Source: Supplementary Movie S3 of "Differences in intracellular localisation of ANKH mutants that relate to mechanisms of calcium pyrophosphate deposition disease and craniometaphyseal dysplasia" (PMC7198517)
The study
ANKH is a transmembrane protein that exports inorganic pyrophosphate. Mutations in it are linked to calcium pyrophosphate deposition disease and craniometaphyseal dysplasia. The authors overexpress GFP-tagged wild-type or mutant ANKH (P5L, E490del, S375del, G389R) in cultured cells, image where each goes, and measure pyrophosphate, mineralization and related enzymes and genes.

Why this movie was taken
It is part of the tests of whether autophagy handles mutant ANKH. Live HEK293 cells co-express ANKH G389R-eGFP (green) and the autophagy marker RFP-LC3 (red); pixels with both signals look yellow. Autophagy was induced for 3 h with 250 nM rapamycin in medium lacking essential amino acids; the supplement labels this movie as the rescue condition (return to normal growth medium). Confocal, single merged panel. The printed clock runs from 01:47:59.98 to 01:49:55.83, about 2 min; its zero point is not stated. The length of the white scale bar and the meaning of the red arrow are not stated for the movie.

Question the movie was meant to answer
Where are G389R ANKH and LC3 in the cell, relative to each other, over time?

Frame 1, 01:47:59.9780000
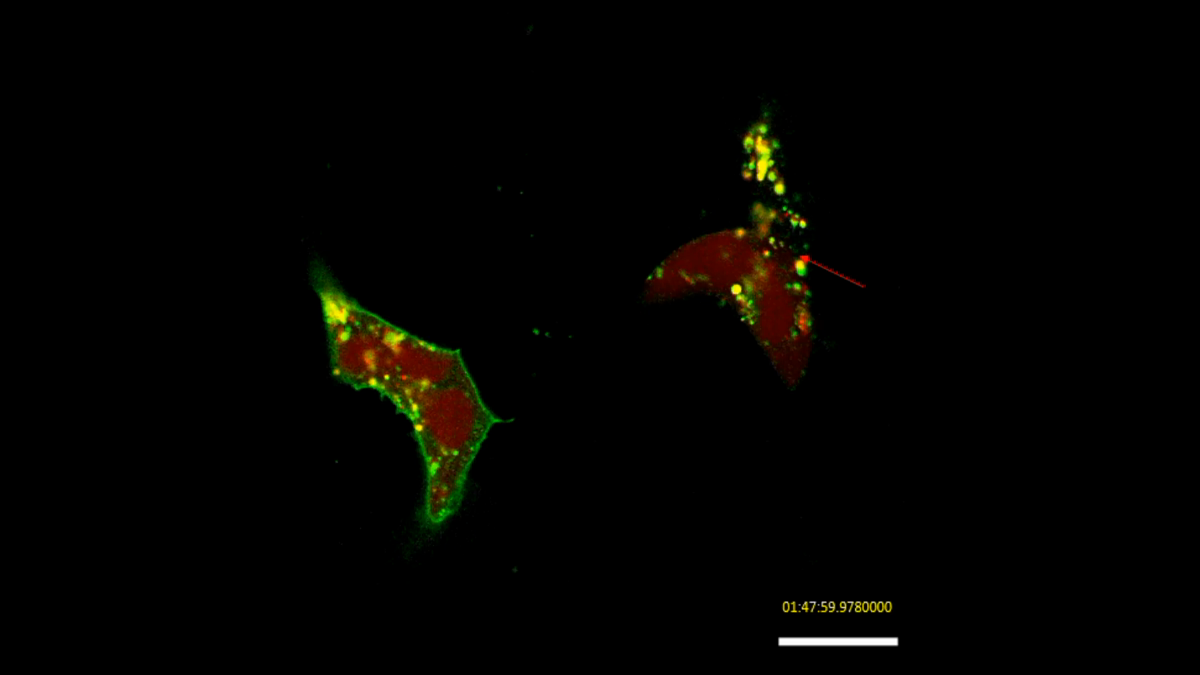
ANKH is a multi-pass membrane protein that normally travels through the secretory pathway to the plasma membrane and raises pyrophosphate outside the cell. It was long described as a pyrophosphate exporter; in HEK293 cells it was found to release ATP and citrate, with pyrophosphate then made from the ATP outside [PMC7371198]. LC3 is mostly soluble until autophagy attaches it to lipid on forming autophagosomes, which then fuse with lysosomes. Rapamycin and amino-acid loss both suppress mTORC1 and so promote this; returning nutrients should let mTORC1 recover. The movie asks whether G389R ANKH shares compartments with LC3 during that return.

The two cells, or small cell groups, differ already. In one, G389R ANKH lines the whole edge, including a thin protrusion, so the mutant can reach the cell surface; it also sits in many internal puncta, often with LC3. In the other, the edge is almost bare and ANKH is concentrated in vesicles, many LC3-positive, including a packed cluster beyond the main cell body and a large round spot at its inner margin. LC3 also shows diffusely, most strongly in smooth areas that are probably nuclei; soluble LC3 is enriched in the nucleus in other cells [PMC2843706]. By the arrow, a double-positive spot touches an ANKH-dominated one.

The double-positive spots are probably autophagosomes or autolysosomes. If the eGFP tag faces the lumen, their pH cannot be very low, because acid quenches eGFP more than RFP; a tag facing the cytosol would report nothing about acidity. Clustered vesicles or LC3 aggregates could also overlap, and overlap alone does not show degradation.

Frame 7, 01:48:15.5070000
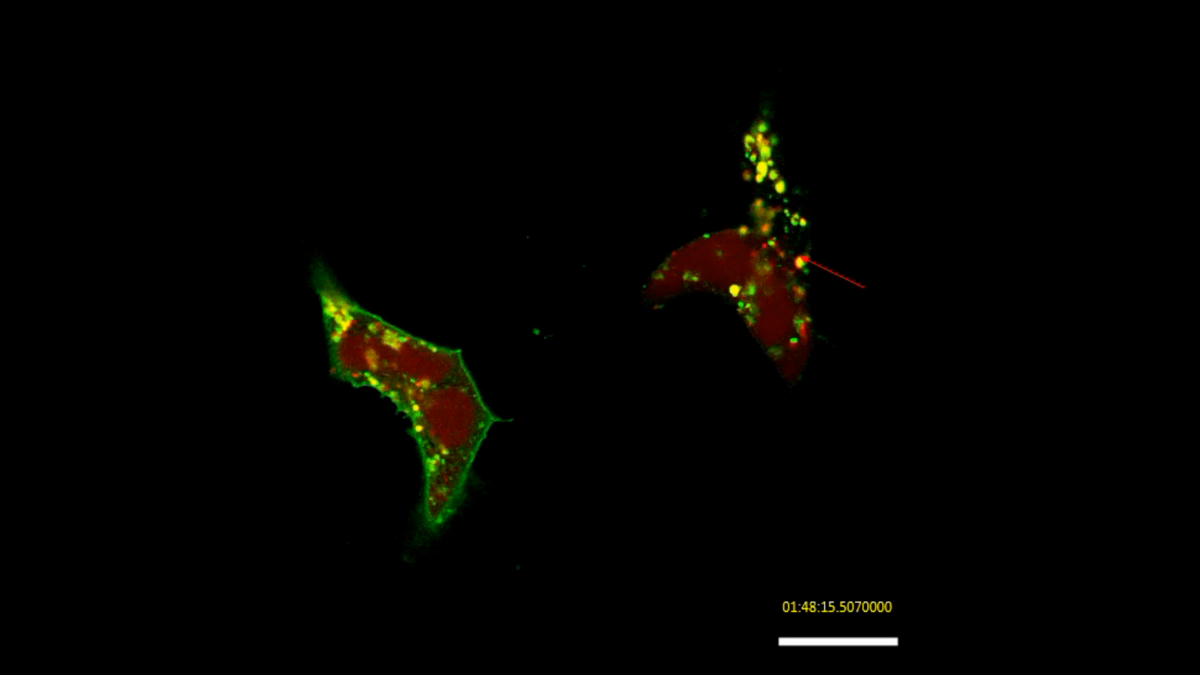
Small vesicles in the vesicle-rich cell are rearranging within 15 s, while most larger compartments keep their places. This fits motor-driven transport of small carriers alongside crowded or tethered larger ones. The arrowed double-positive compartment is an exception: it shifts by up to about half its own width toward the packed cluster. Most of the ANKH-dominated signal that trailed it has gone, leaving a small ANKH spot close by. The partner may have separated, fused with it or left the focal plane; no merging is seen, so this is not evidence of fusion. Along the same margin, a compact ANKH spot now lies against LC3 signal, either as two touching compartments or one that moved between channel exposures.

The packed cluster and the large round spot keep both markers, so nothing shows ANKH being lost from them. The other cell still carries G389R ANKH all along its edge, suggesting a stable surface pool on this timescale.

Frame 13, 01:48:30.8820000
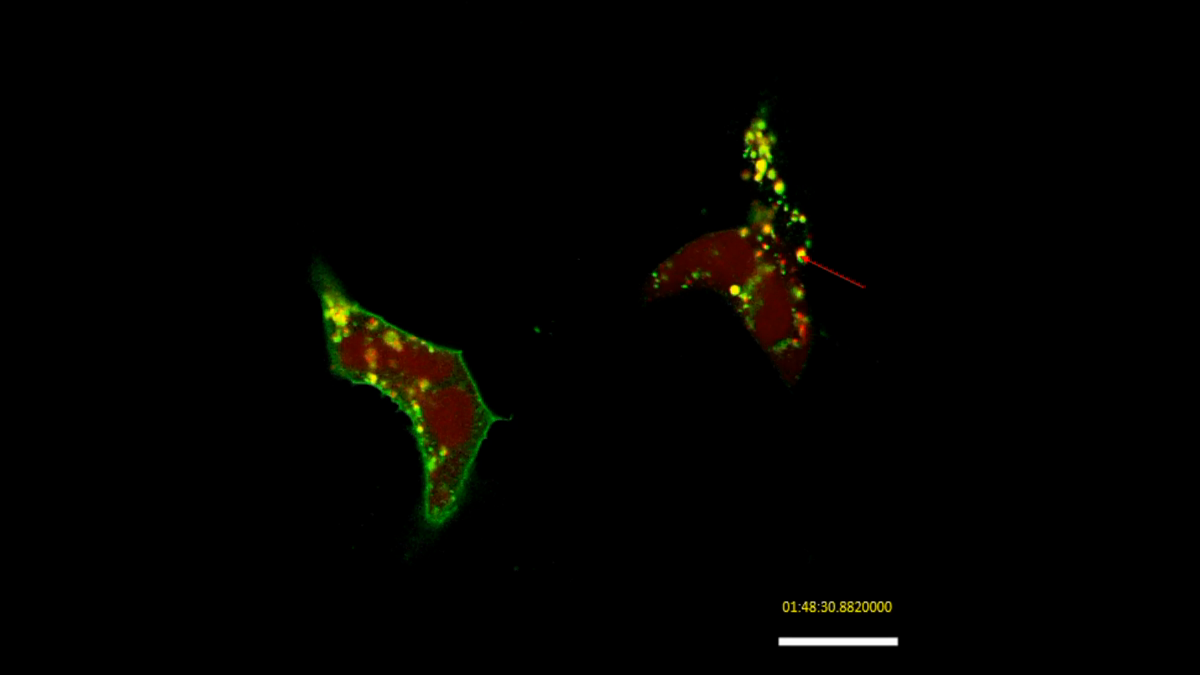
G389R ANKH vesicles keep redistributing in the vesicle-rich cell, and one of the larger double-positive compartments is travelling too. The arrowed compartment moves by about three quarters of its own width toward the packed cluster, keeping both markers, whereas the large round spot and the main cluster vesicles hold their places. ANKH patches beside the round spot now extend as a band into the gap between the two smooth, probably nuclear, areas, with weaker LC3 along it. This could be endosomes, lysosomes or Golgi gathering near the nuclei, or membrane drifting into focus. Small ANKH-rich vesicles still form a beaded trail leading toward the packed cluster, which suggests the cluster lies in a thin process of this cell.

The compact ANKH spot against LC3 at the outer margin is no longer there, and a streak now lies nearby, ending in LC3-positive signal. That points to a brief contact or passing carrier rather than established cargo capture.

The diffuse LC3 in both cells has dimmed by about 15–20% since the start while the other cell's surface ANKH is unchanged. Equal fading in two separate cells is best explained by RFP bleaching, so a compartment that looks richer in ANKH later need not have lost LC3. Neither cell shows clear ANKH loss.

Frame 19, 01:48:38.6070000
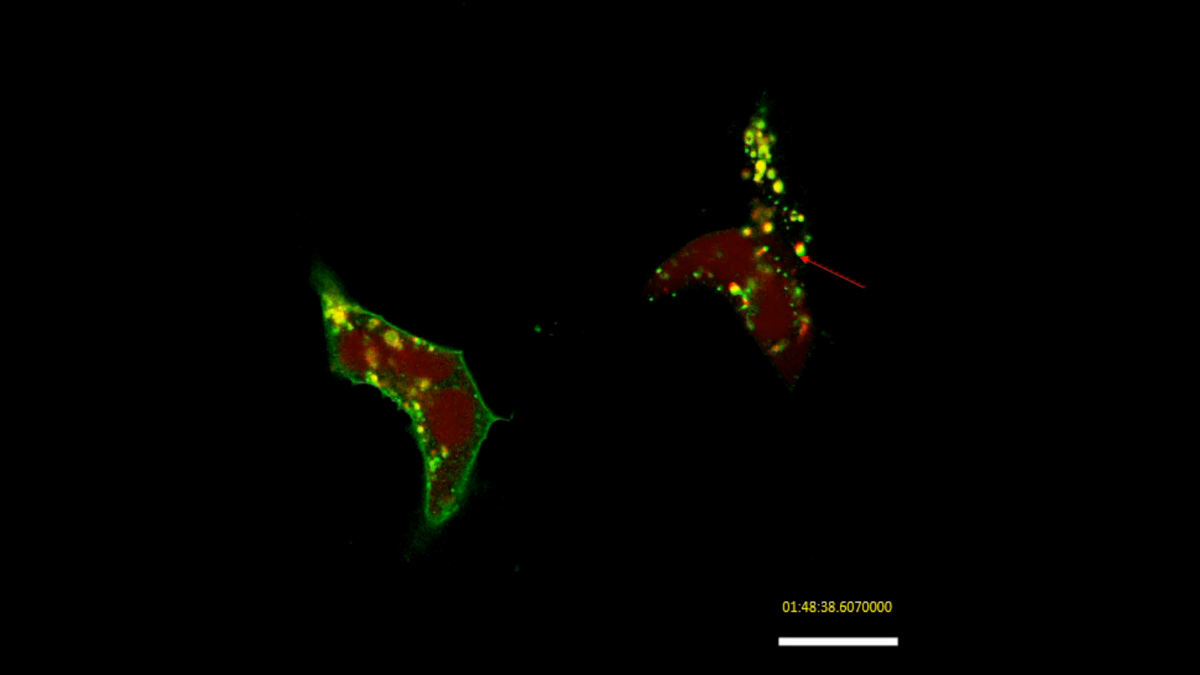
G389R ANKH and LC3 travel together in the arrowed compartment, which advances another half of its own width toward the packed cluster within 8 s and now stands clear of the arrowhead. Their joint movement favours a shared compartment, or firmly attached ones, over chance overlap. The two signals are offset, however: LC3 lies on the leading side, overlap in the middle and ANKH behind. The large round spot at the inner margin, nearly uniformly double-positive 8 s ago, now has a similar LC3 cap. Each could be two touching compartments or one with uneven membrane domains. Movement between channel exposures could also produce both caps, especially in a compartment moving this fast. Neither shows fusion or cargo release.

In the packed cluster, one vesicle whose rim was only partly visible before now shows a closed ANKH ring around a dimmer lumen, and LC3 follows the same rim. That fits ANKH and lipidated LC3 both in the limiting membrane rather than ANKH as engulfed cargo, at least there.

The ANKH band between the probable nuclei has broken into patches, favouring mobile vesicles or focus drift over a stable structure. The other cell's surface ANKH persists.

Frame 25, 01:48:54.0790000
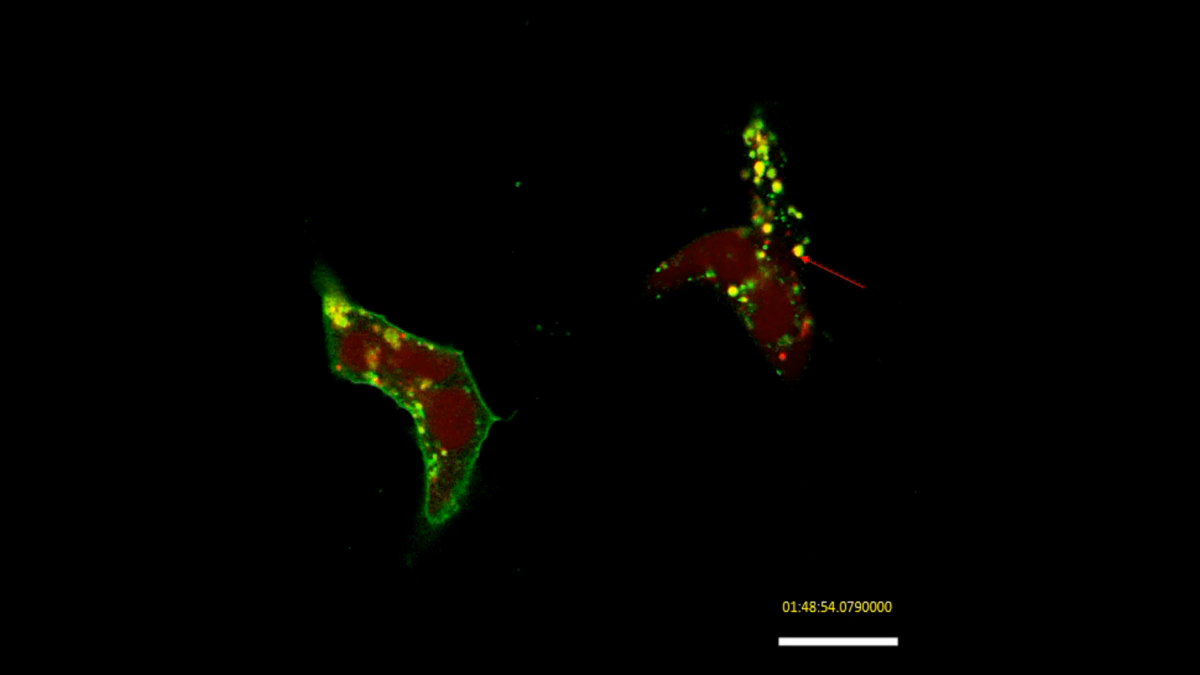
G389R ANKH and LC3 again coincide in the arrowed compartment and in the large round spot at the inner margin: both have lost their LC3 caps within 15 s and look almost uniformly double-positive. This weakens my earlier reading of touching compartments or membrane domains; brief movement between channel exposures now explains the caps better. These two compartments therefore seem to hold both markers persistently, without visible loss of ANKH, and the arrowed one has nearly stopped advancing.

The vesicle-rich cell is also changing shape. Its tapering arm has narrowed by about a quarter since the start as its concave edge recedes toward the opposite edge, while the other cell's nucleus stays in place, so this is not stage drift. The arm may be retracting, or thinning out of the focal plane.

Elsewhere in this cell, a compact LC3 spot with little ANKH now lies beyond the lower probable nucleus, close to where a mixed patch sat before, while an ANKH patch with little LC3 lies beside that nucleus. The mixed patch may have been two neighbouring compartments that separated, or other vesicles may have moved into focus. The LC3 spot could be an autophagosome lacking ANKH or, if the tag faces the lumen, an acidic autolysosome with quenched eGFP; one appearance cannot decide.

The packed cluster and the other cell's surface ANKH persist.

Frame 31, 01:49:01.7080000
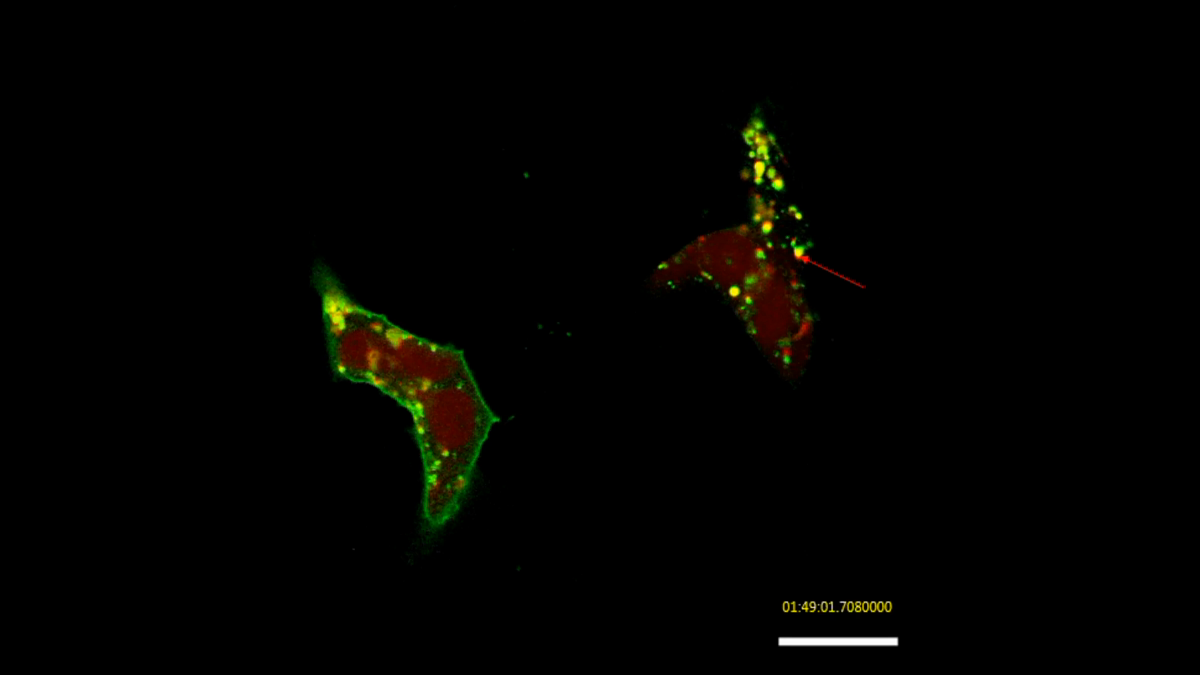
The vesicle-rich cell keeps delivering small G389R ANKH carriers past nearly stationary double-positive compartments. Within 8 s, ANKH-rich spots have gathered around the arrowed compartment, one touching it, much as at the start. Repeated contacts without visible merging suggest passing traffic or brief docking rather than fusion.

The lone LC3 spot beyond the lower probable nucleus now sits against an ANKH spot. That makes my idea of an ANKH-free or acid-quenched compartment less secure: these could be neighbouring vesicles, or one moving between channel exposures. Several vesicles near the packed cluster and nuclei also show LC3 offset toward the same side, whereas the large round spot remains uniformly double-positive, so local motion explains this better than a whole-image shift.

Along the outer margin, an LC3-rich, ANKH-poor streak persists and now looks longer and curved. It could be a tubule or aligned autophagic vesicles; its persistence shows that not all LC3 structures carry much visible ANKH. The other cell's surface ANKH remains unchanged.

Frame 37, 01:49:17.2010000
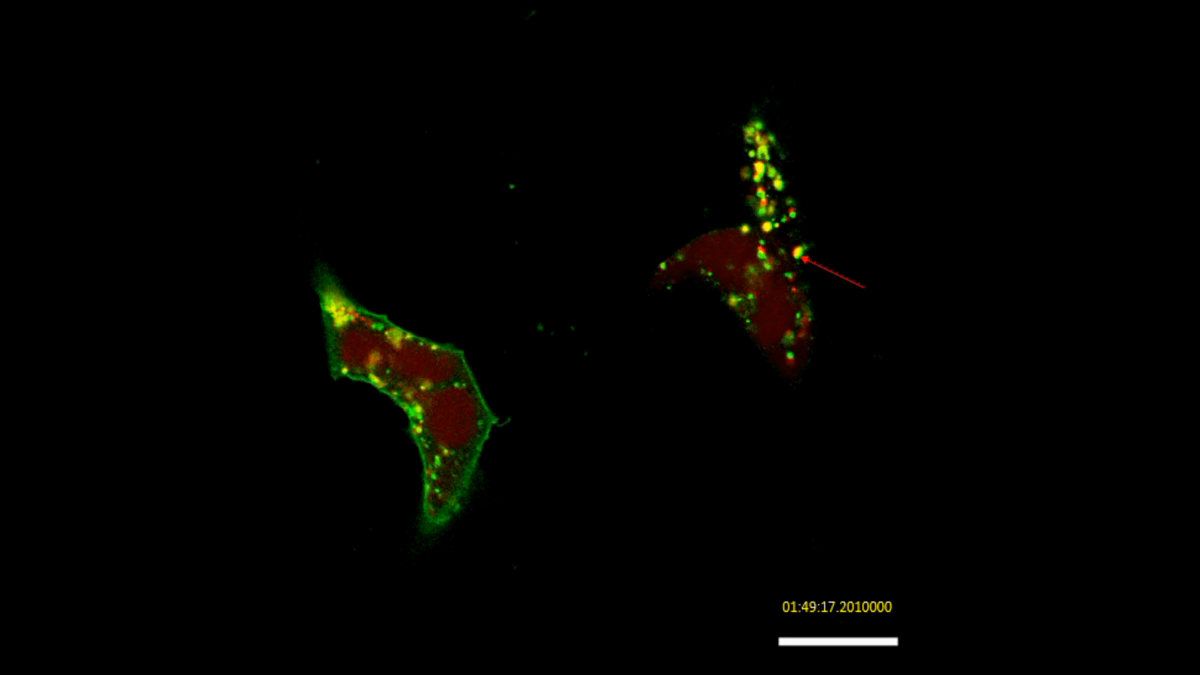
The large double-positive compartment at the inner margin has disappeared from the place it held for a minute, and a dimmer mixed patch now lies about one diameter farther along the margin. Either the compartment moved sideways and partly out of focus, or it left the focal plane and another vesicle came into view. G389R ANKH and LC3 vanished together from the old position, which does not fit acidification, because that should have spared RFP; degradation is unlikely to remove both this fast. A double-positive spot at the cell body's upper edge, faint for the last 23 s, is bright again, and newly resolved vesicles lie between the body and packed cluster; both fit movement into focus.

The LC3-rich streak has broken into patches, favouring shifting vesicles over a stable tubule. At the lower tip, the ANKH and LC3 spots have swapped order, so their contact is not fixed. The arrowed compartment keeps both markers as surrounding ANKH carriers thin out. The cell's tapering arm continues to narrow.

The other cell retains surface ANKH. Its fine process, only partly visible 15 s ago, shows again along its length as a curved, ANKH-carrying thread, probably a filopodium or retraction fibre.

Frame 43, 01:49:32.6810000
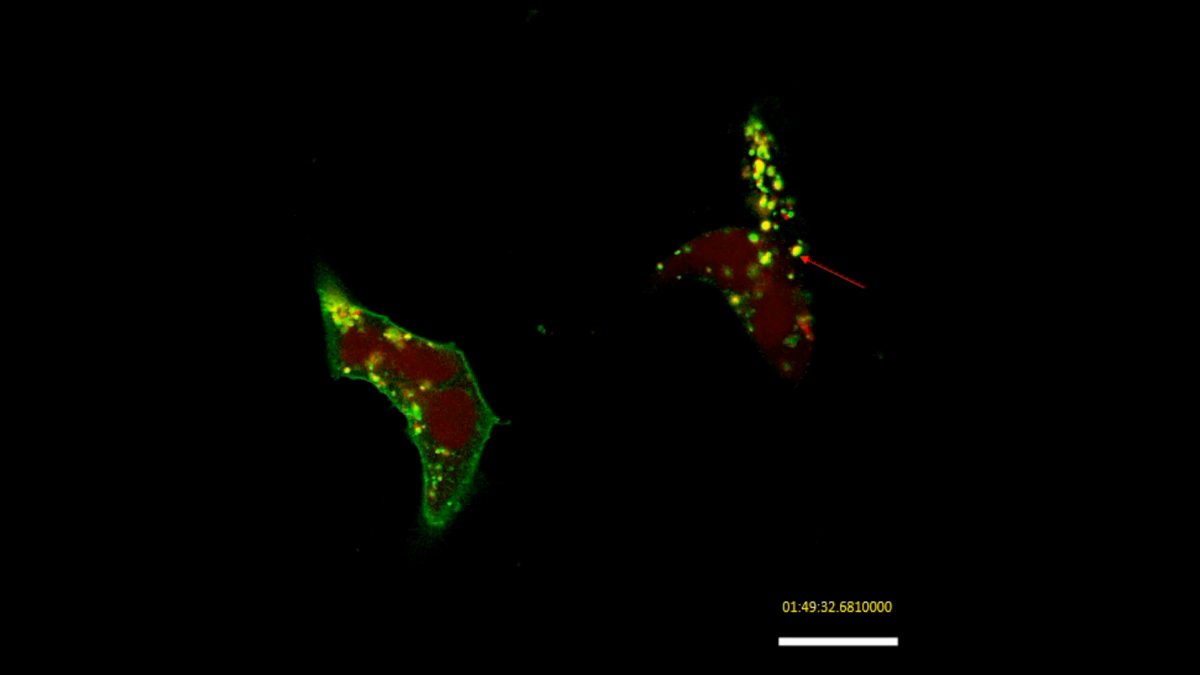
G389R ANKH and LC3 stay together in the larger compartments of the vesicle-rich cell, while vesicles around them keep shifting. At the inner margin, the dim mixed patch has sharpened into a compact double-positive spot, but it is smaller than the earlier one and stays about a diameter away from its old position. It may be the same compartment displaced along the margin, or a different vesicle now in focus; the old position remains empty, so its contents' fate is unknown. The arrowed compartment and the largest vesicles of the packed cluster also keep both markers.

Overlap changes in both directions elsewhere. Stacked LC3 and ANKH spots near the upper probable nucleus are replaced by a lobed, double-positive group. At the body's upper edge the double-positive spot is gone and an ANKH-dominated one lies about a diameter away. Vesicle exchange or motion between channel exposures could explain both; neither shows fusion. The lower-tip pair has dimmed in both markers, probably leaving focus.

The LC3-rich streak at the outer margin is compact again, with ANKH mainly at its upper end, so I dismissed a persistent tubule or aligned group too readily.

The other cell keeps its surface ANKH, and its fine process has flattened except for an upturned tip, consistent with a flexible thread.

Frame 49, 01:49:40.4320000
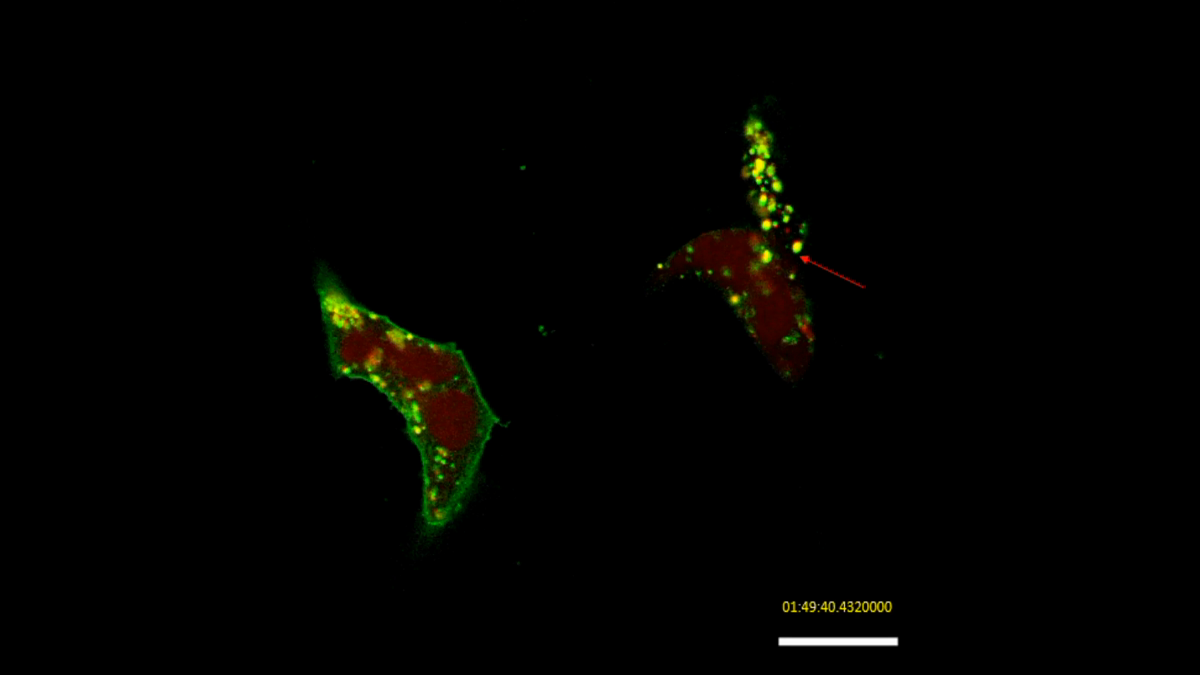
The arrowed compartment moves again after about 50 s of little net progress, shifting by a third to a half of its own width toward the packed cluster and staying double-positive. G389R ANKH and LC3 therefore move together a second time, which strengthens the case for a shared compartment, or firmly attached ones, over chance overlap. LC3 lines its leading edge, as expected if it moved between channel exposures. The small ANKH carrier beside it is gone, and ANKH spots now lie farther toward the cluster. If one is the same carrier, it separated without fusing.

At the cluster's base, a mixed clump has resolved into discrete ANKH vesicles with little LC3 and separate LC3 spots, so part of that earlier overlap was probably crowding. The ANKH-dominated spot at the body's upper edge has given way to a faint LC3-rich patch, most simply through vesicle exchange or focus change.

The inner-margin spot and LC3-rich streak persist. The other cell retains surface ANKH, and its fine process bends again.

